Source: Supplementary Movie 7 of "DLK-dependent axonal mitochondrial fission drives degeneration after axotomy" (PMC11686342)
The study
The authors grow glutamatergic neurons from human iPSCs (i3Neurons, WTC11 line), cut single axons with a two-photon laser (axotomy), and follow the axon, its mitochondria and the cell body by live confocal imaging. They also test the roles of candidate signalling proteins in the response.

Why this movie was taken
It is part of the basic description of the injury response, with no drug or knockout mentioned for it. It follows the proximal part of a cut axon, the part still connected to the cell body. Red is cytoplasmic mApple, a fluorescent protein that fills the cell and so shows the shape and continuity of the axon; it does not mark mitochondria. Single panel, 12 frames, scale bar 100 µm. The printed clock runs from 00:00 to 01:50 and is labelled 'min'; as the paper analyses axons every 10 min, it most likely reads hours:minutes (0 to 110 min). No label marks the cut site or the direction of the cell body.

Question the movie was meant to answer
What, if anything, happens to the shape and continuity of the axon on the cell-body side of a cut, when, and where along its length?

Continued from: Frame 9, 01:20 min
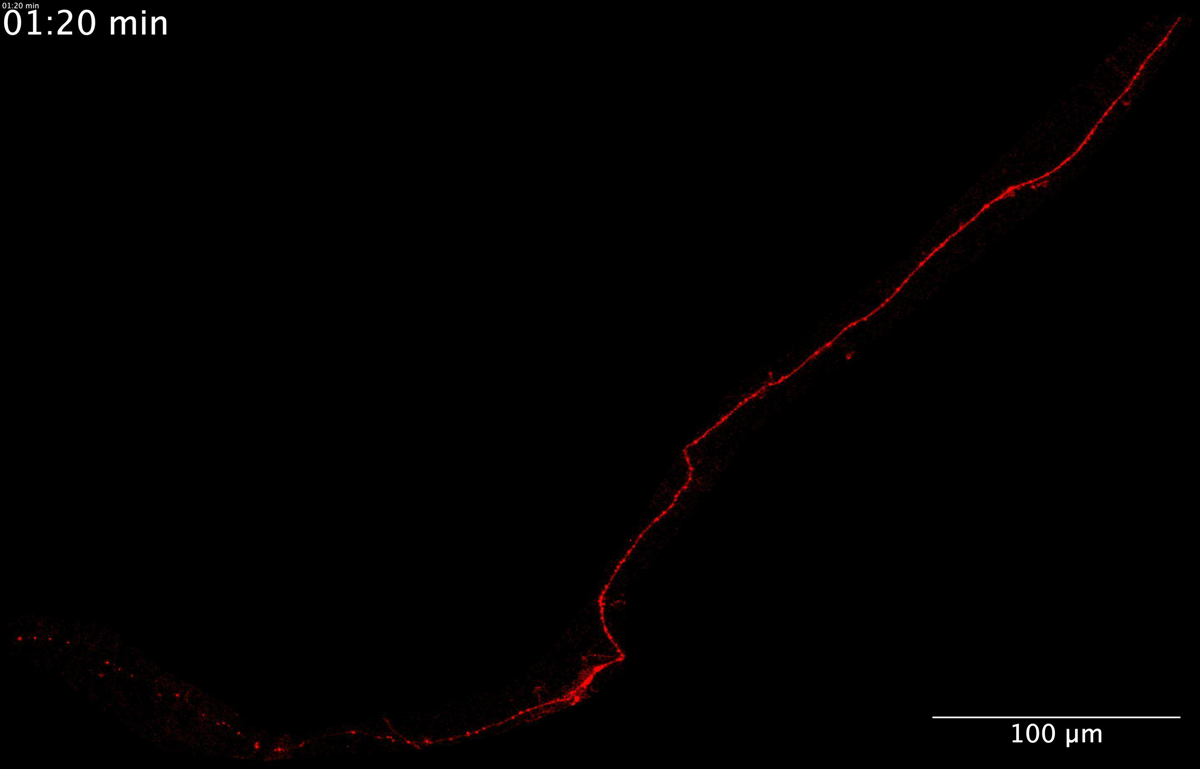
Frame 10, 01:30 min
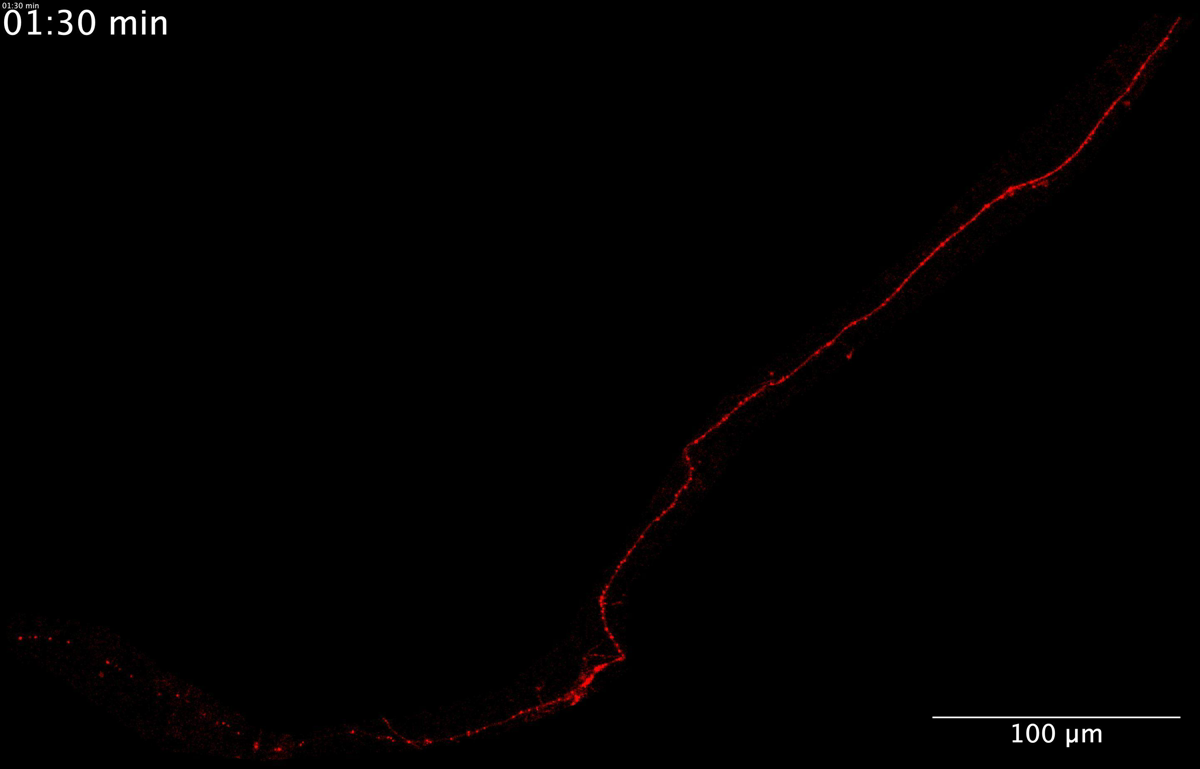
The thicker shaft loses more, so the step at 01:20 was not a one-frame focus effect. Between the sharp bend and the next kink mApple is down to about 40 per cent of its start and sits in rounder, more separate beads with dimmer links, most clearly just above the sharp bend; the straighter stretch beyond the kink follows more weakly, and the far end least. The beads dim along with the links, only more slowly, so cytoplasm is probably leaving the whole stretch instead of being squeezed into beads. Links still join the beads, so this is thinning rather than proven fragmentation.

Toward the thin end, the stretch just past the bend loses more of its faint line, leaving dots with dark gaps over about half its length, which fits the slow inward creep. Even the veil's thick core turns lumpier, so its protection looks increasingly partial. Around it the small lower curl straightens and fades, and a fine diagonal strand, faint for the last hour, shows again above, suggesting that the membrane still remodels or that very fine processes hover at the detection limit. Neither end retracts or forms a bulb.

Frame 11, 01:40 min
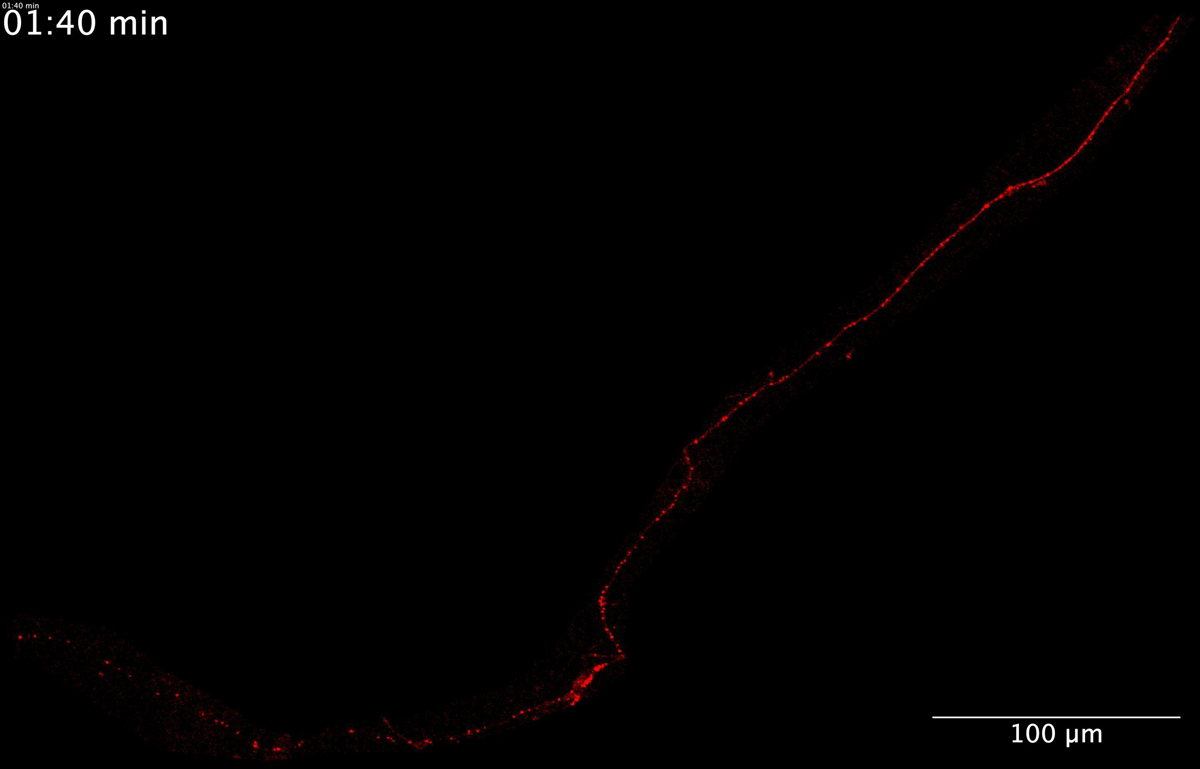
The thicker shaft near the sharp bend takes its largest step so far. Between that bend and the next kink, mApple now sits in discrete beads with links faint or undetectable, where all were still joined ten minutes ago; the stretch is down to little more than a quarter of its starting signal and about a fifth of its length is near background. The same pattern strengthens more mildly along the straighter stretch beyond the kink, while the far end stays continuous at over half its signal, so severity grades away from the thin end. The beads keep their places and also dim, which fits cytoplasm escaping or draining away while small remnants stay, most of them at mitochondria in the companion recording (Supplementary Movie 6). A leaky membrane could do this; in cut mouse sympathetic axons swellings rupture and release their contents (PMC7508847). Thin links fall below detection first, so breakage is still unproven.

The veil-bearing stretch now yields too: its thick core separates into clumps, the link to the sharp bend almost vanishes, and the taper toward the thin end becomes spaced dots. The stalked protrusion and the nearby spike have nearly disappeared, by withdrawal or dimming, although the fine strand from the veil to the bend and the knob at the step persist. Neither end retracts.

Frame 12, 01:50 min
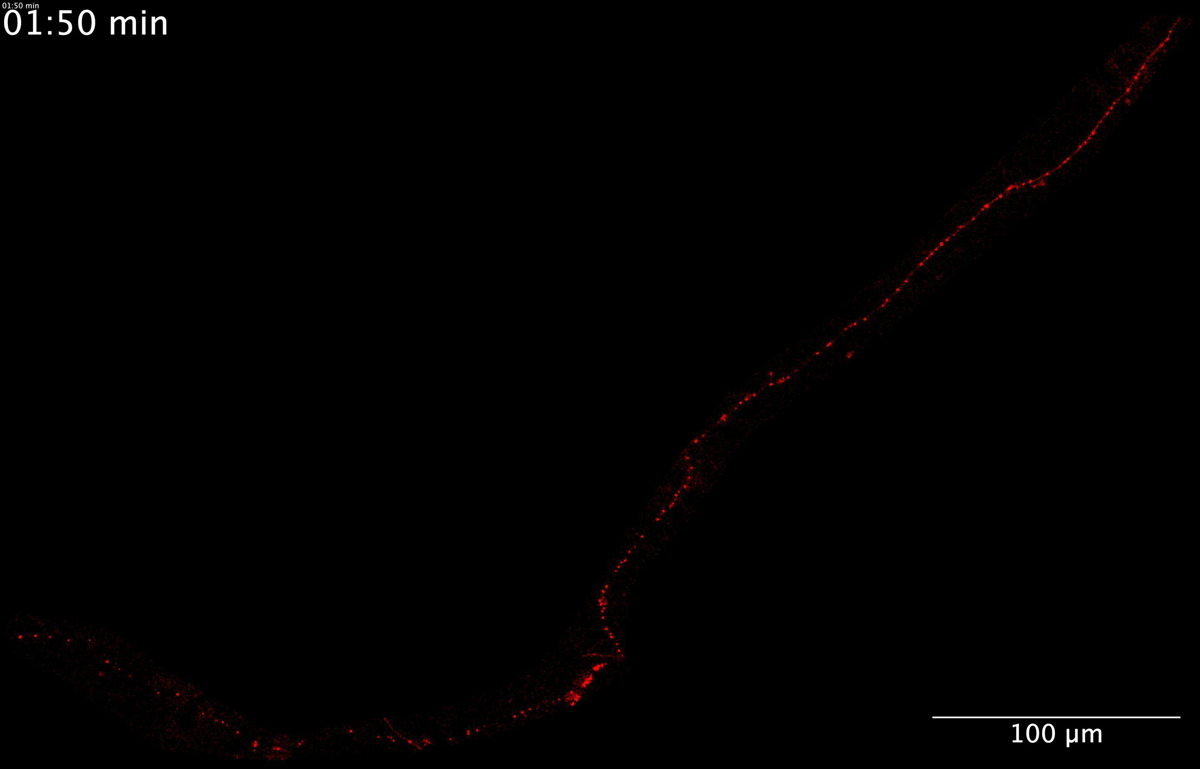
The loss now reaches the far end, the part of the axon that stayed smooth longest, where signal drops from about 55 to under 40 per cent of its start and the line turns to beads still joined by faint links. On the straighter stretch nearer the kink, links are now lost over roughly 40 per cent of the length. Between the sharp bend and the kink they are mostly undetectable, and the veil-bearing core has split into three clumps with no visible link to the bend. A fine strand beside that bend stays visible as the shaft link disappears, and a thin side process joining the taper has kept about two thirds of its signal throughout, so bleaching cannot explain the emptied shaft.

Over 110 minutes the axon has thus gone from a continuous cylinder to a row of dots, starting at the thin end and reaching the far end last, without retraction. The far end started slightly dimmer than the middle of the shaft yet failed later, so distance from the probable cut explains the order better than calibre alone. The dots lie on fragmented mitochondria in the companion recording (Supplementary Movie 6) and never brightened, so loss of cytoplasm, with probable cytoskeletal failure, fits better than swelling. Neither physical fragmentation nor injury as the sole cause is proven, since no uncut axon is shown.

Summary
This human neuron's axon depends on its cell body for supply, and on microtubules and a spectrin-actin lattice to hold its calibre. At 00:00 mApple filled it as one continuous cylinder, with veils and fine processes at its margin. The thin end lost a third of its signal in ten minutes and was a row of dots by 00:30. Loss passed the bend that first bounded it by 00:40 and opened gaps there by 00:50 to 01:00. After a lull near 01:10, the thicker shaft gave way from 01:20 and lost most links around the sharp bend by 01:40; by 01:50 the veil-bearing core was in three clumps and the far end was beaded but still faintly joined. The dots never brightened, so cytoplasm was lost, not gathered into varicosities. A companion recording of the same axon (Supplementary Movie 6) shows that nearly every dot lies on a mitochondrion, and that most mitochondria fragmented by 00:20 to 00:40, about an hour before the thicker shaft lost its shape. Leakage through a failing membrane and cytoskeletal breakdown are probable. Calpain drives proximal fragmentation after rat optic nerve crush (PMC5109185) but was not visible here. Neither visible end retracted.

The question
The movie answers most of it. Over 110 minutes the cell-body side of the axon goes from smooth to dotted along essentially all of the roughly 620 µm in view. Signal halves by 00:20 in the outer 100 µm, by 01:00 about 200 µm in, around 01:20 to 01:30 between 225 and 475 µm, and by 01:50 at the far end: ordered, but not at a constant speed. No label marks the cut, but the companion movie is described as a wave moving toward the cell body and starts at the thin end, so the cut probably lies beyond that end and the change spreads retrogradely. Bleaching is not the main cause, because the far end kept over half its signal at 01:40 while the thin end was nearly empty, and a fine side process kept about two thirds to the end. Physical fragmentation is likely but unproven, because submicrometre links could fall below detection. With one axon and no uncut control, injury cannot be fully separated from imaging stress.

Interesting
1. The order follows distance from the probable cut better than calibre. The far end began slightly dimmer than the middle of the shaft yet failed last, although the veil-bearing core resisted longer than its neighbours, so local volume or adhesion may also protect. Confidence is moderate. Cutting axons of matched calibre at known distances, with uncut imaged controls, would separate the two.

2. Dots lie on mitochondria: 99 per cent fall within 0.8 µm of one, against about a third expected by chance. A rounded organelle may hold open a collapsing axon, or may trap mApple; but the final dot brightness is close to a fixed fraction of the mitochondrial signal, so carry-over of mito-GFP into the mApple channel is a real alternative. Neurons with mApple alone, or a membrane label, would tell whether these are true varicosities.

3. Mitochondria fragment long before the shaft empties, so fragmentation could be an upstream step or just an earlier marker of calcium. Cytoplasm could leave by leakage or by flow into parts out of view. In cut mouse sympathetic axons, extracellular dextran begins to enter after about 50 minutes as swellings rupture (PMC7508847). Adding dextran to the medium here, with calpain inhibition or blocked fission, would test these ideas. Confidence in leakage is moderate to low.

